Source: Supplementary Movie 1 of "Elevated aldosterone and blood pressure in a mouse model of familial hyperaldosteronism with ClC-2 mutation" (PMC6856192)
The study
The authors made mice carrying one copy of a chloride channel mutation (Clcn2 R180Q/+), matching one found in patients with inherited overproduction of the adrenal hormone aldosterone. They compare hormones, blood pressure, adrenal structure and adrenal cell calcium with wildtype mice.

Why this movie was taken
It is the wildtype recording; Supplementary Movie 2 is the mutant counterpart. An acute adrenal slice (cut at 100–150 µm) is loaded with the calcium dye Calbryte 520 AM (greyscale, brighter when calcium rises) and continuously perfused at about 33 °C. The printed label gives the angiotensin II (AT-II) concentration, from "no AT-II" to "1 nM AT-II"; the paper's protocol also includes 20 pM. Single widefield view, 40x objective. The cells studied are zona glomerulosa cells, near the capsule; no zones are marked in the frames shown. The paper says bright white spots in similar images are likely apoptotic cells. Methods: one image every 100 ms; playback speed, potassium level (3 or 5 mM) and scale are uncertain. Bleaching was corrected for display.

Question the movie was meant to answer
How does calcium in individual wildtype glomerulosa cells behave over time at different AT-II concentrations?

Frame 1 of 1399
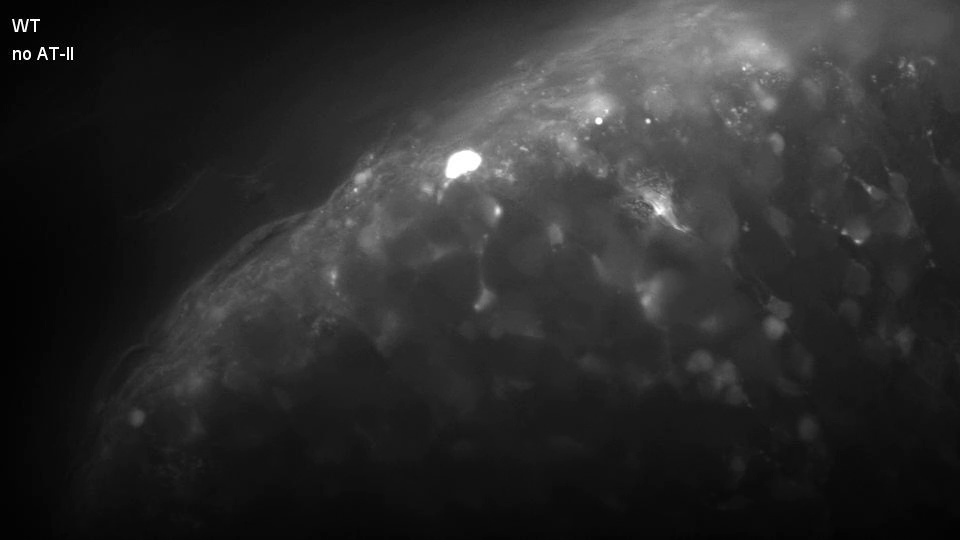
The zona glomerulosa, the layer of cell clusters just under the adrenal capsule, makes aldosterone, and calcium is its main trigger. From other work, glomerulosa cells rest at a very negative voltage set by potassium channels, yet in intact slices they can fire rhythmic voltage spikes that admit calcium through voltage-gated channels. Angiotensin II, through Gq-coupled AT1 receptors, releases stored calcium and inhibits potassium channels, which favours spiking; sustained calcium signals then drive aldosterone synthase expression and steroid production. ClC-2 matters because chloride leaving through it depolarizes the cell. This wildtype slice shows how the normal channel complement behaves, first without hormone and then as angiotensin II is raised.

Without the hormone, most of the rounded cells inside the fibrous capsule are dim, consistent with low calcium, although dye loading and depth also set Calbryte brightness. A few cells are moderately bright, but one frame cannot say whether they are caught mid-spike or simply hold more dye. The saturated body beneath the capsule is probably a dying cell that has lost calcium control. The thin, branched bright profiles between the clusters are probably stromal or vascular cells, so their signal should not be counted as glomerulosa activity.

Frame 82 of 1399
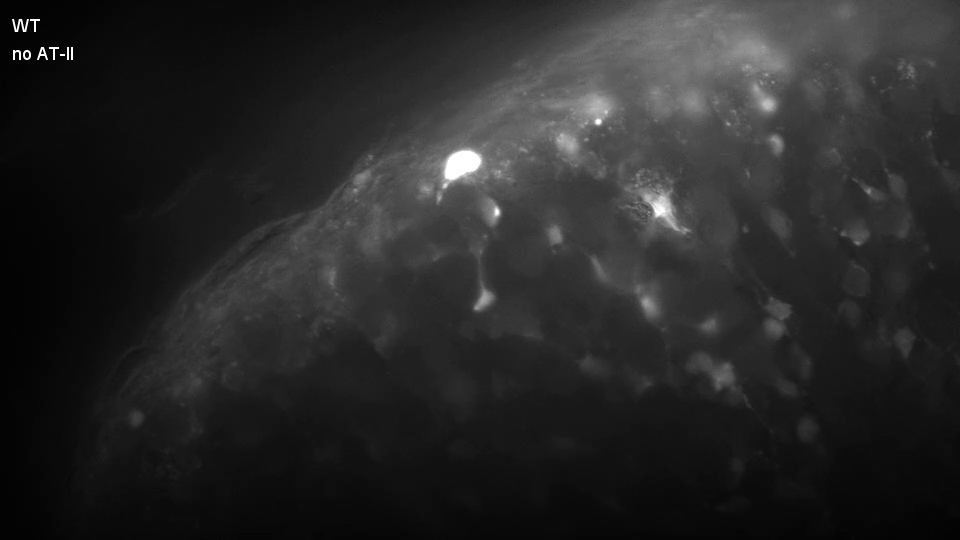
Without angiotensin II, the glomerulosa cells still show no clear calcium spiking: the dim cells in the clusters stay dim, and none rises and falls in the frames sampled. That fits cells held near a negative resting voltage by potassium channels, with voltage-gated calcium channels mostly closed, though a brief spike between sampled frames could be missed. The moderately bright cells mostly keep their signal, so they were probably not caught mid-spike in the first frame; heavier dye loading or a steadily raised calcium level fits better.

A few profiles just under the capsule brighten slowly, as does the edge of a cell beneath the saturated body. Nearby puncta fade and the slender intercellular process sharpens over the same period, so a slow focus or tissue shift is the likelier cause than calcium entry. The saturated cell stays at ceiling, consistent with lost calcium control, but saturation would hide any fluctuation.

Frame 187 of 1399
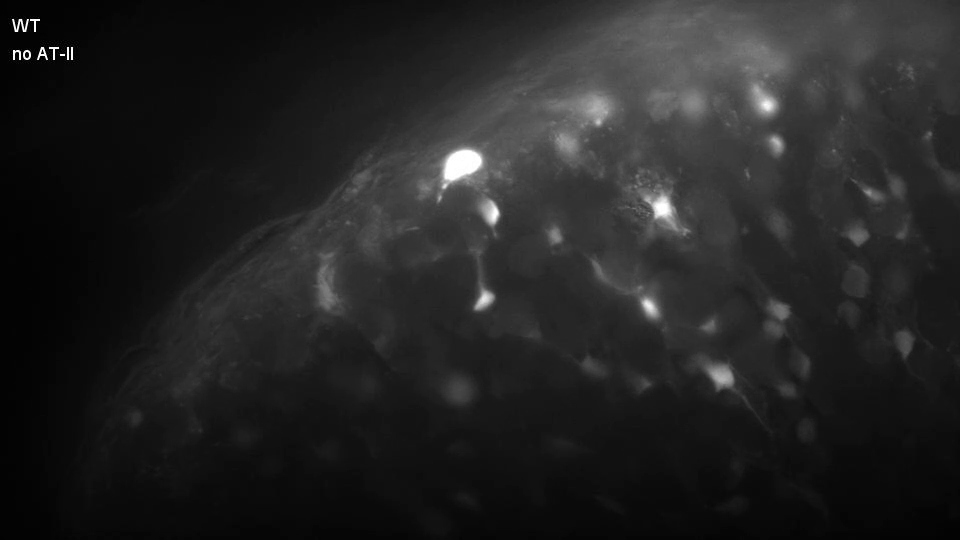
Still without angiotensin II, three profiles near the capsule produce clear calcium rises, and none looks like a typical rounded glomerulosa cell. A small compact body above the star-shaped cell brightens early for a few frames and falls back. Around mid-interval, a flattened profile lying along the inside of the capsule jumps by about 40% within about three movie frames and decays over roughly the next fifteen, with a weaker second rise later. Near the end, a streaked cell wrapped along a cluster's edge lights up abruptly. Neighbours barely change each time, so focus drift cannot explain these rises. The flattened and streaked shapes suggest capsular, stromal or vascular cells, with either channel entry or store release as the source.

Elsewhere, cell bodies and processes sharpen and brighten gradually, deeper rounded cells emerge, and surface puncta fade. This supports a slow focal shift, although slow calcium rises in a few cells, such as the one beneath the saturated body, cannot be excluded. Most rounded glomerulosa cells remain dim, with no repeated spiking resolved, consistent with quiet, hyperpolarized cells.

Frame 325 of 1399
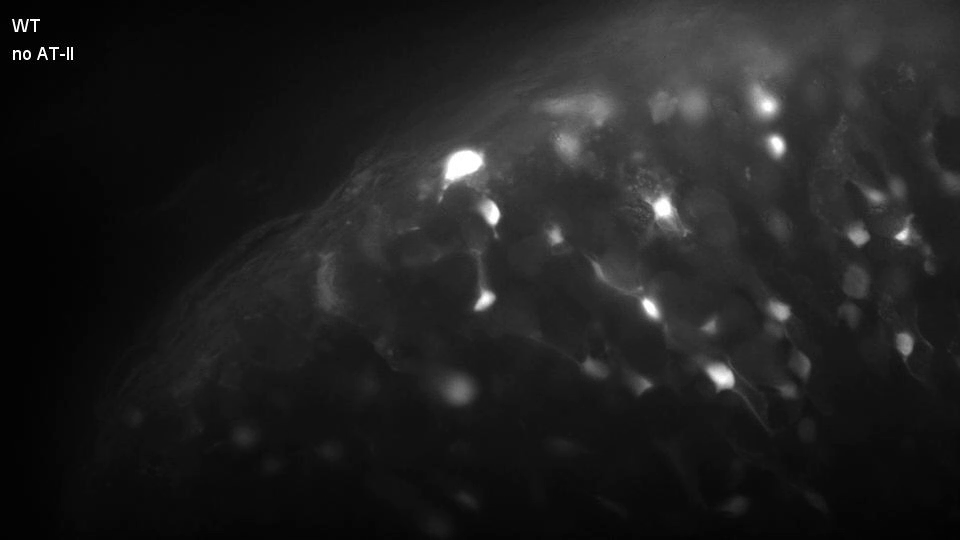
Still without angiotensin II, the streaked cell at the inner capsule edge clears its calcium: it stays bright briefly, then fades to a dim outline and does not fire again in the sampled frames. This decay supports a real calcium transient, with pumps and exchangers probably exporting calcium or returning it to stores. It looks like a single slow event rather than rhythmic spiking.

A second cell, small and angular, wedged among the deeper clusters, behaves differently. It is almost dark at first, brightens in steps around mid-interval while its neighbours change little, and then stays bright. This suggests a sustained calcium rise, from prolonged entry or store release, or perhaps early damage. Its pointed shape again suggests a stromal or vascular cell, though identity is unproven.

Several rounded profiles, including one deep cell and one below the capsule, brighten gradually; focus drift could contribute. Most rounded glomerulosa cells remain dim, with no repeated spiking resolved, consistent with a quiet, hyperpolarized baseline.

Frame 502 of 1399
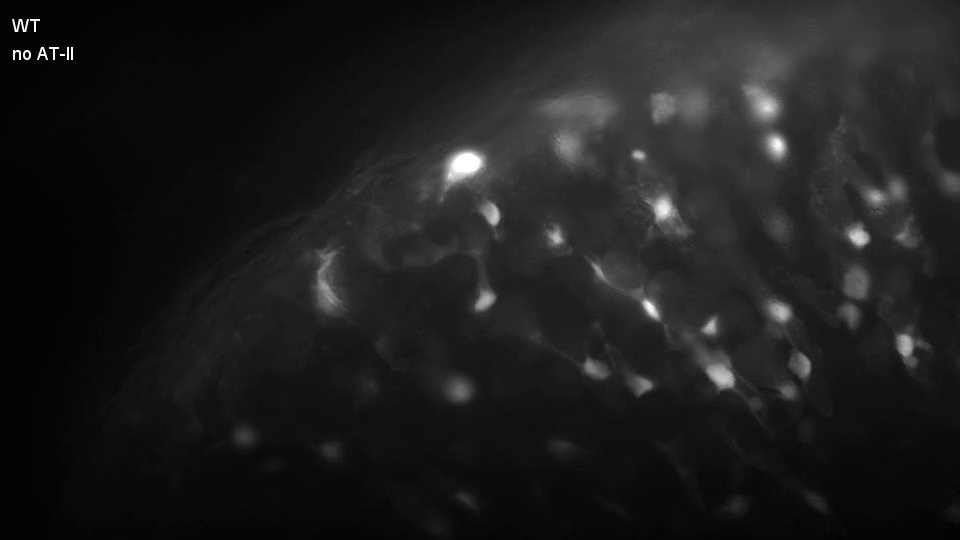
Still without angiotensin II, the streaked cell at the inner capsule edge signals again. It stays a dim outline for the first part of the interval, then brightens along its whole curved length over about fifty frames, peaks near frame 472 and begins to fade. The earlier rise was therefore not a one-off: the cell can clear its calcium and recharge, with a long quiet gap between the two events. This rise is several times slower than the first, which fits a gradual store release or a slow entry better than one abrupt channel opening, though the trigger may differ each time. Its shape still suggests a capsular, stromal or vascular cell, so it does not show glomerulosa spiking.

The compact body above the star-shaped cell also becomes brighter and stays so. Farther inside the slice, the small angular cell loses most of its signal, so its rise was prolonged but reversible, which argues against irreversible damage. Focus contributes elsewhere, where bright bodies soften together as dim outlines and processes sharpen.

The rounded glomerulosa cells remain dim with no resolved spikes, still consistent with a hyperpolarized baseline.

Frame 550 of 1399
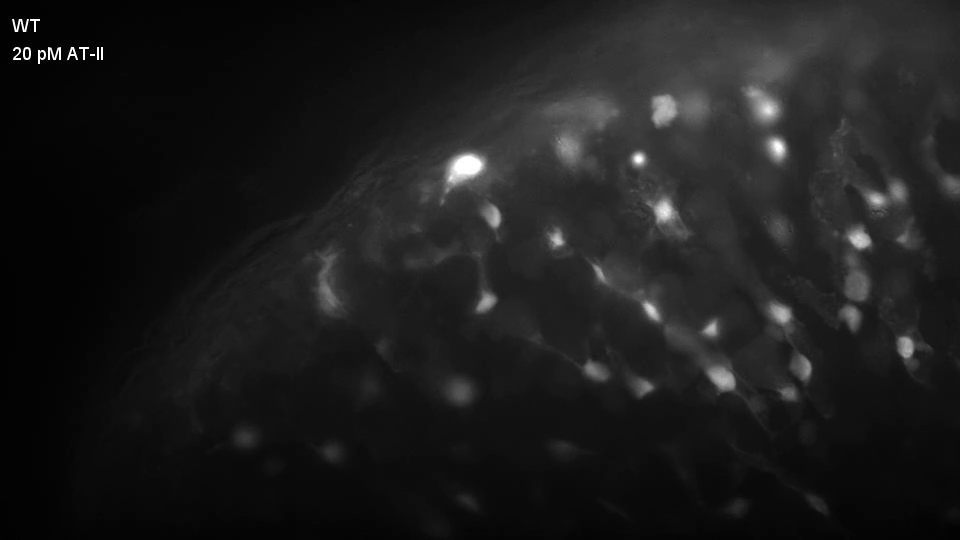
The slice enters 20 pM angiotensin II about midway through this interval, a concentration within the range reported for circulating hormone, but the glomerulosa cells have not visibly responded. The dim rounded cells in the clusters stay dim after the label changes, with no spikes resolved. The hormone must still wash into the tissue, occupy AT1 receptors and, probably, inhibit enough potassium channels for the cells to reach spiking threshold, so this short exposure says little about their sensitivity.

The streaked cell at the inner capsule edge slowly loses signal, completing much of its second calcium decay. Because this fading begins before the label change, it is recovery, not a hormone effect.

Two bodies below the capsule gain signal instead. The small compact one brightens and becomes rounder, starting before the label change. The lobed body beside the capsule begins a steeper climb, rising by roughly 40% while the star-shaped and saturated cells do not brighten, so it reports a calcium rise, or dye retained in a failing cell, more than a focal shift. The timing could suggest a hormone effect, but a dying cell losing calcium control fits its lobed, granular shape better.

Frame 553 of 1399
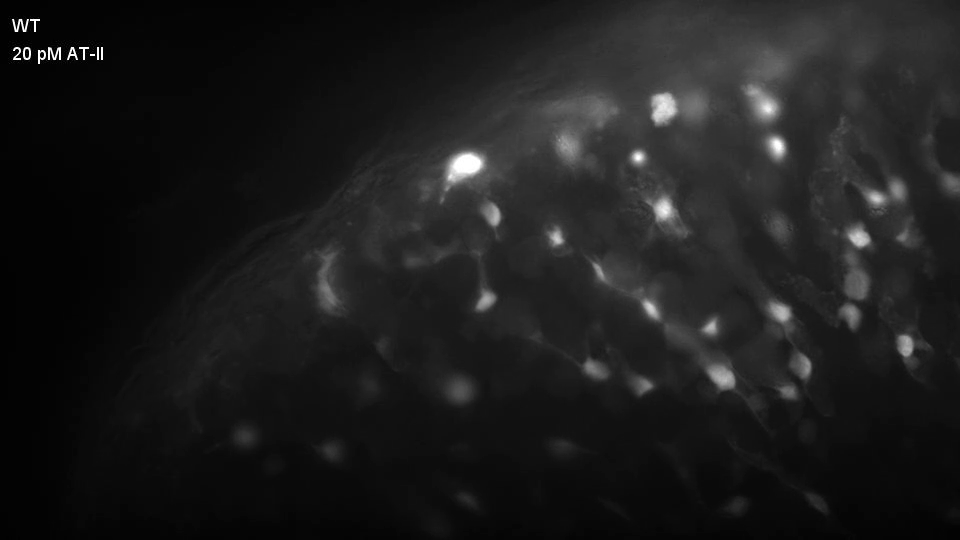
One cell changes over these three frames in 20 pM angiotensin II: the lobed body below the capsule steps up by about a quarter, continuing the climb it had already begun. The compact body, the star-shaped cell and other bright cells nearby change by only about 1% in total signal, so neither the small knock that shifts the whole slice nor a refocus explains it well. A sudden extra calcium load in a failing cell is probable, through membrane leak or store release.

The dim rounded glomerulosa cells show no rise. The interval may cover only about 0.3 s if each movie frame is one acquired image, or a few seconds if the movie is condensed. Either way it is probably too short for wash-in and receptor signalling, so the quiet does not show that these wildtype cells are insensitive to 20 pM. The streaked cell at the inner capsule edge holds its partly decayed signal.

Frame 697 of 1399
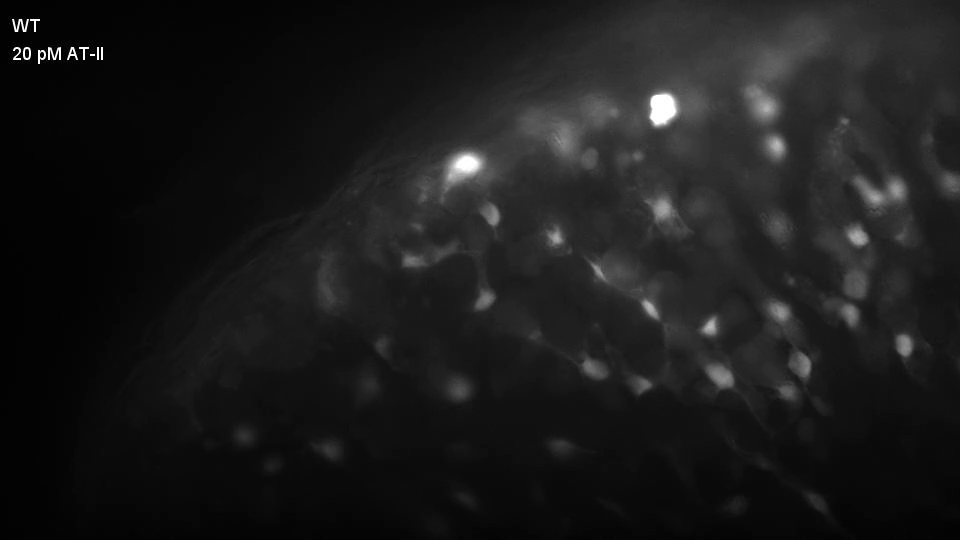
In 20 pM angiotensin II, a few cells give the first brief, reversible calcium rises inside the clusters, while most clustered cells stay dim. A small patch in a dim cluster lights up by about half near frame 583, flickers once more and is back to baseline within about thirty frames. Near the end, a large rounded cell beside the star-shaped cell brightens over about ten frames and stays up, the best glomerulosa candidate so far. AT1 signalling lifting the most excitable cells past threshold is a likely cause, but so few events could be spontaneous.

Below the capsule, the compact body loses most of its signal in one abrupt step, faster than its build-up, which suggests rupture or dye loss more than calcium pumping. Slightly later a round profile and a curved one near it brighten almost together, peak at the same time and fade in parallel. A shared stimulus, or fragments and neighbours of a dying cell, could explain that.

The lobed body climbs steadily to saturation, as expected if a probably apoptotic cell is losing calcium control. The streaked cell at the inner capsule edge finishes its recovery, and a branched profile near it brightens slowly.

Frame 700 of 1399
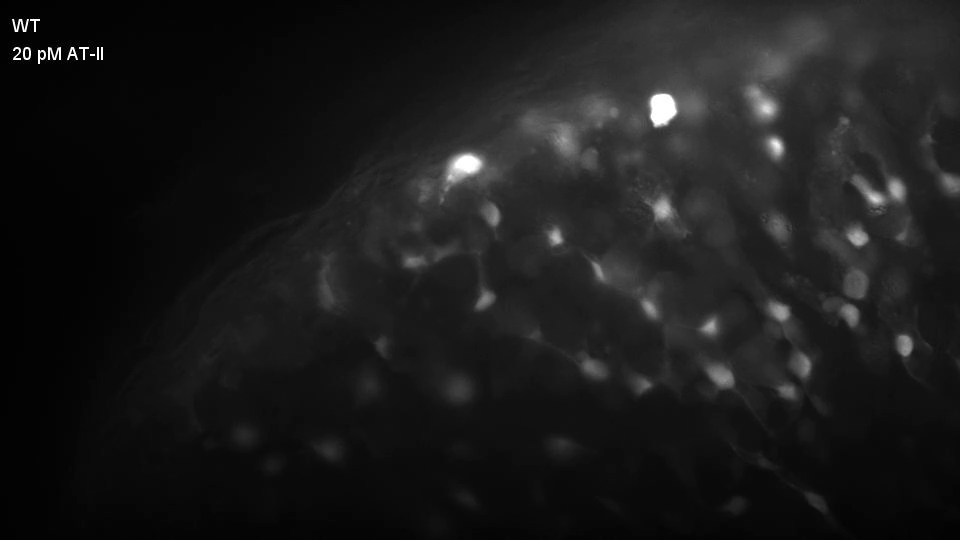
The glomerulosa cells give no convincing new calcium response to 20 pM angiotensin II in this brief interval. The slice's focal plane appears to jump: cell edges, granular surfaces and thin processes sharpen in some places while other bodies blur, all at once across stromal-looking and rounded profiles. Separate cells spiking would brighten individually and then decay, so a refocus, a tissue movement or a cut in the recording is more likely than a coordinated hormone response.

Deeper inside the slice, rounded cells gain clear outlines without a matching rise in signal, and the streaked cell at the inner capsule edge becomes crisper without clearly firing. The small round profiles below the capsule blur and dim in the same step, so their remaining fading cannot be read as calcium clearance. The two saturated, probably dying cells stay at ceiling. Brightness before and after this step should not be compared directly as calcium level.

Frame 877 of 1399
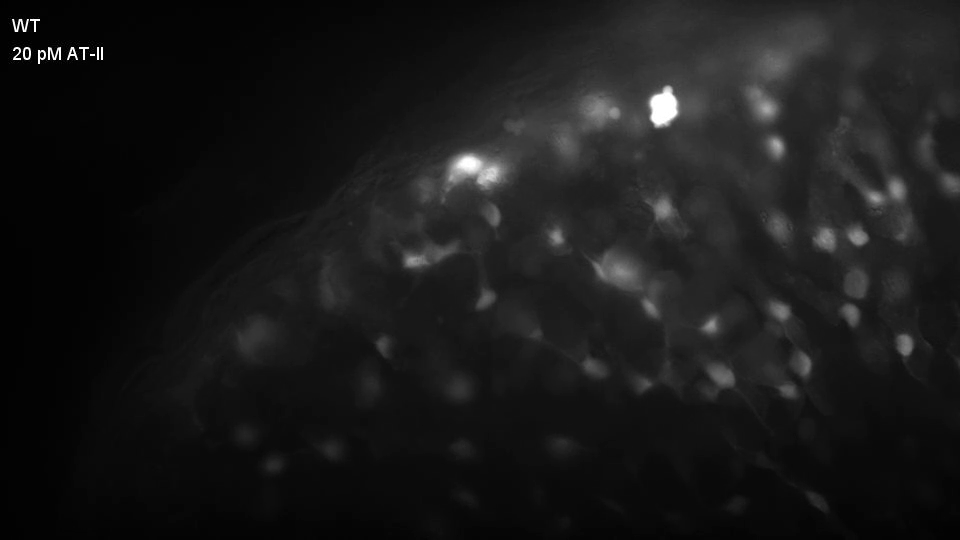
In 20 pM angiotensin II, the cluster cells now show two kinds of calcium signal, brief flashes and slow build-ups, in only a few cells. The rounded cell beside the star-shaped cell falls back to baseline soon after the start, then makes smaller, short rises later. A blurred profile under the lobed body flashes by about a third and recovers within a few frames, and another beyond the star-shaped cell does so once. These isolated, reversible rises resemble the single calcium spikes that glomerulosa cells fire at low angiotensin II in other slices (PMC7125102), where they depend on Cav3 channels.

A large rounded cell bordered by a thin stromal-looking process instead climbs progressively, by more than half, while that process changes little. A blurred cell nearer the capsule edge and a compact cell deeper in the slice climb too. Such steady build-up could be fused spikes, continued entry or early overload. Most clustered cells stay dim.

Beside the long-saturated body beneath the capsule, a neighbouring cell brightens stepwise, perhaps through damage or calcium overload. The lobed, probably dying body ends with a small bulge, consistent with apoptotic blebbing.

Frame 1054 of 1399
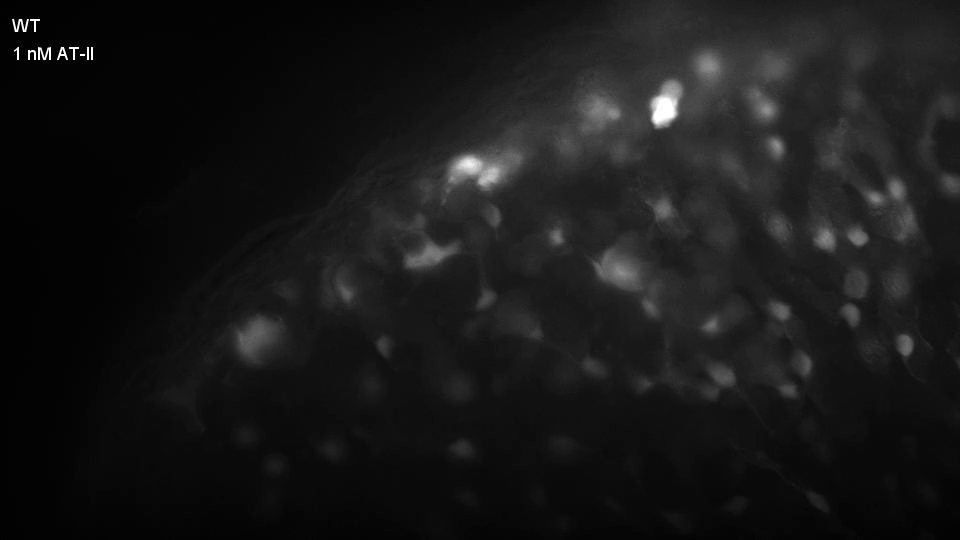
Late in 20 pM angiotensin II, a few cells fire repeated, brief calcium rises, so spiking is now resolved. A cell next to the streaked cell at the inner capsule edge flashes three times, then settles at a raised plateau; the streaked cell itself stays dim. A blurred profile below the capsule, near the lobed body, flashes in a train that continues across the switch to 1 nM, and one beside the long-saturated body does the same before staying bright. Spikes that crowd into a plateau fit calcium entering faster than pumps clear it. AT1 signalling that depolarizes the most sensitive cells is a plausible drive.

The blurred round cell near the capsule edge climbs to its peak around the switch and stays raised, and the large cluster cell holds its level. A round profile under the capsule, beyond the lobed body, starts rising before the label changes and keeps climbing, so 1 nM did not start it. Most clustered cells stay dim, including after the switch, when wash-in may be incomplete.

The lobed body's bulge swells into a rounded bleb as its bright core shrinks, strengthening the case for a dying cell.

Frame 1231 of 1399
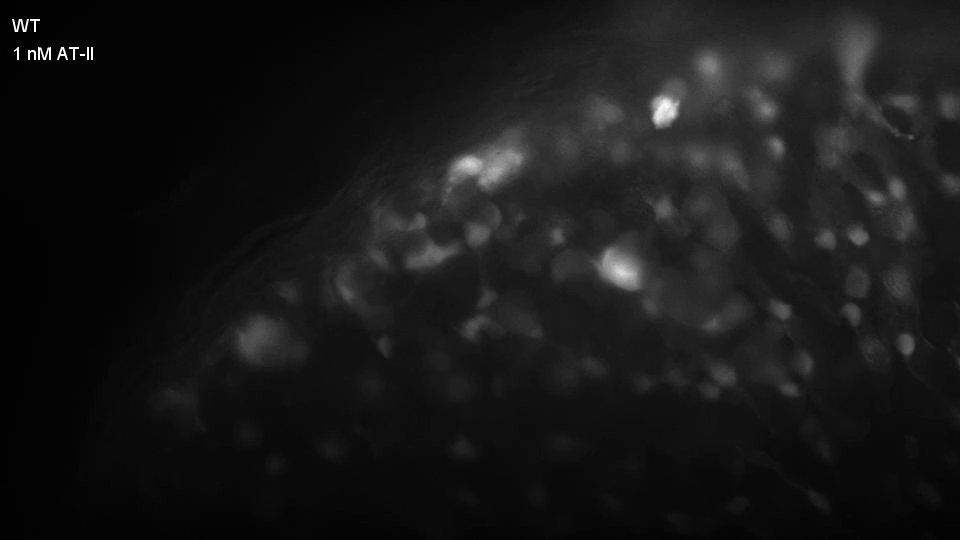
In 1 nM angiotensin II, the wildtype glomerulosa cells start to spike. Roughly forty sites through the clusters each fire three or more brief calcium rises, against only a handful during 20 pM. Many flashes last one or two sampled frames and return to baseline. Most sites begin some 70 to 130 frames after the label changes, as wash-in and AT1 signalling would predict. Each spikes on its own schedule: a rounded cell beside the star-shaped, probably stromal cell flares repeatedly, nearly doubling at its strongest, and a deep cell fires isolated spikes. A profile lying just below the capsule switches on in bursts late in the interval. In other slices angiotensin II drives such spikes through Cav3 channels, even with stores emptied (PMC7125102), so voltage-gated entry is the likelier source than store release.

Some cells step up and stay raised, such as a round cell beneath the long-saturated body and a neighbour of the blurred cell near the capsule edge. The large cluster cell climbs by about half and looks more compact, so overload is possible.

The lobed body's bleb fades, perhaps through dye leakage. A tapered profile with a thin process emerges at the capsule, probably stromal or vascular.

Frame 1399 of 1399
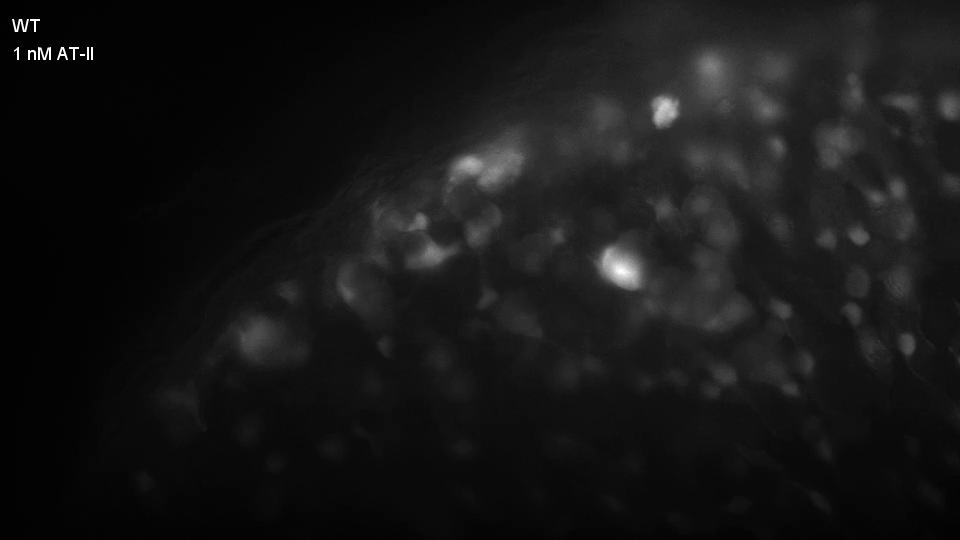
In the final stretch of 1 nM angiotensin II, the wildtype glomerulosa cells keep spiking, somewhat less often than before, and each on its own schedule. The rounded cell beside the star-shaped, probably stromal cell flares again late and recovers, a deep cell fires a cluster of spikes and then holds a raised level, and a patch below the lobed body fires two further bursts. A profile near the capsule, beside the tapered cell, switches on and off abruptly and is on again at the end. In other cells spikes shrink as the baseline climbs, as if entry now outpaces clearance; gradual inactivation of calcium channels could add to this. The large cluster cell peaks, then holds a high plateau, so overload remains possible.

The tapered profile at the capsule first brightens further, then its thin process becomes beaded while the body fades. Beading after a calcium surge suggests injury or degeneration, with dye loss, more than ordinary clearance.

Overall, wildtype cells are mostly quiet without hormone, spike sparsely in 20 pM, and spike repeatedly and widely in 1 nM. Most then return to their earlier level between spikes, while a minority stay raised.

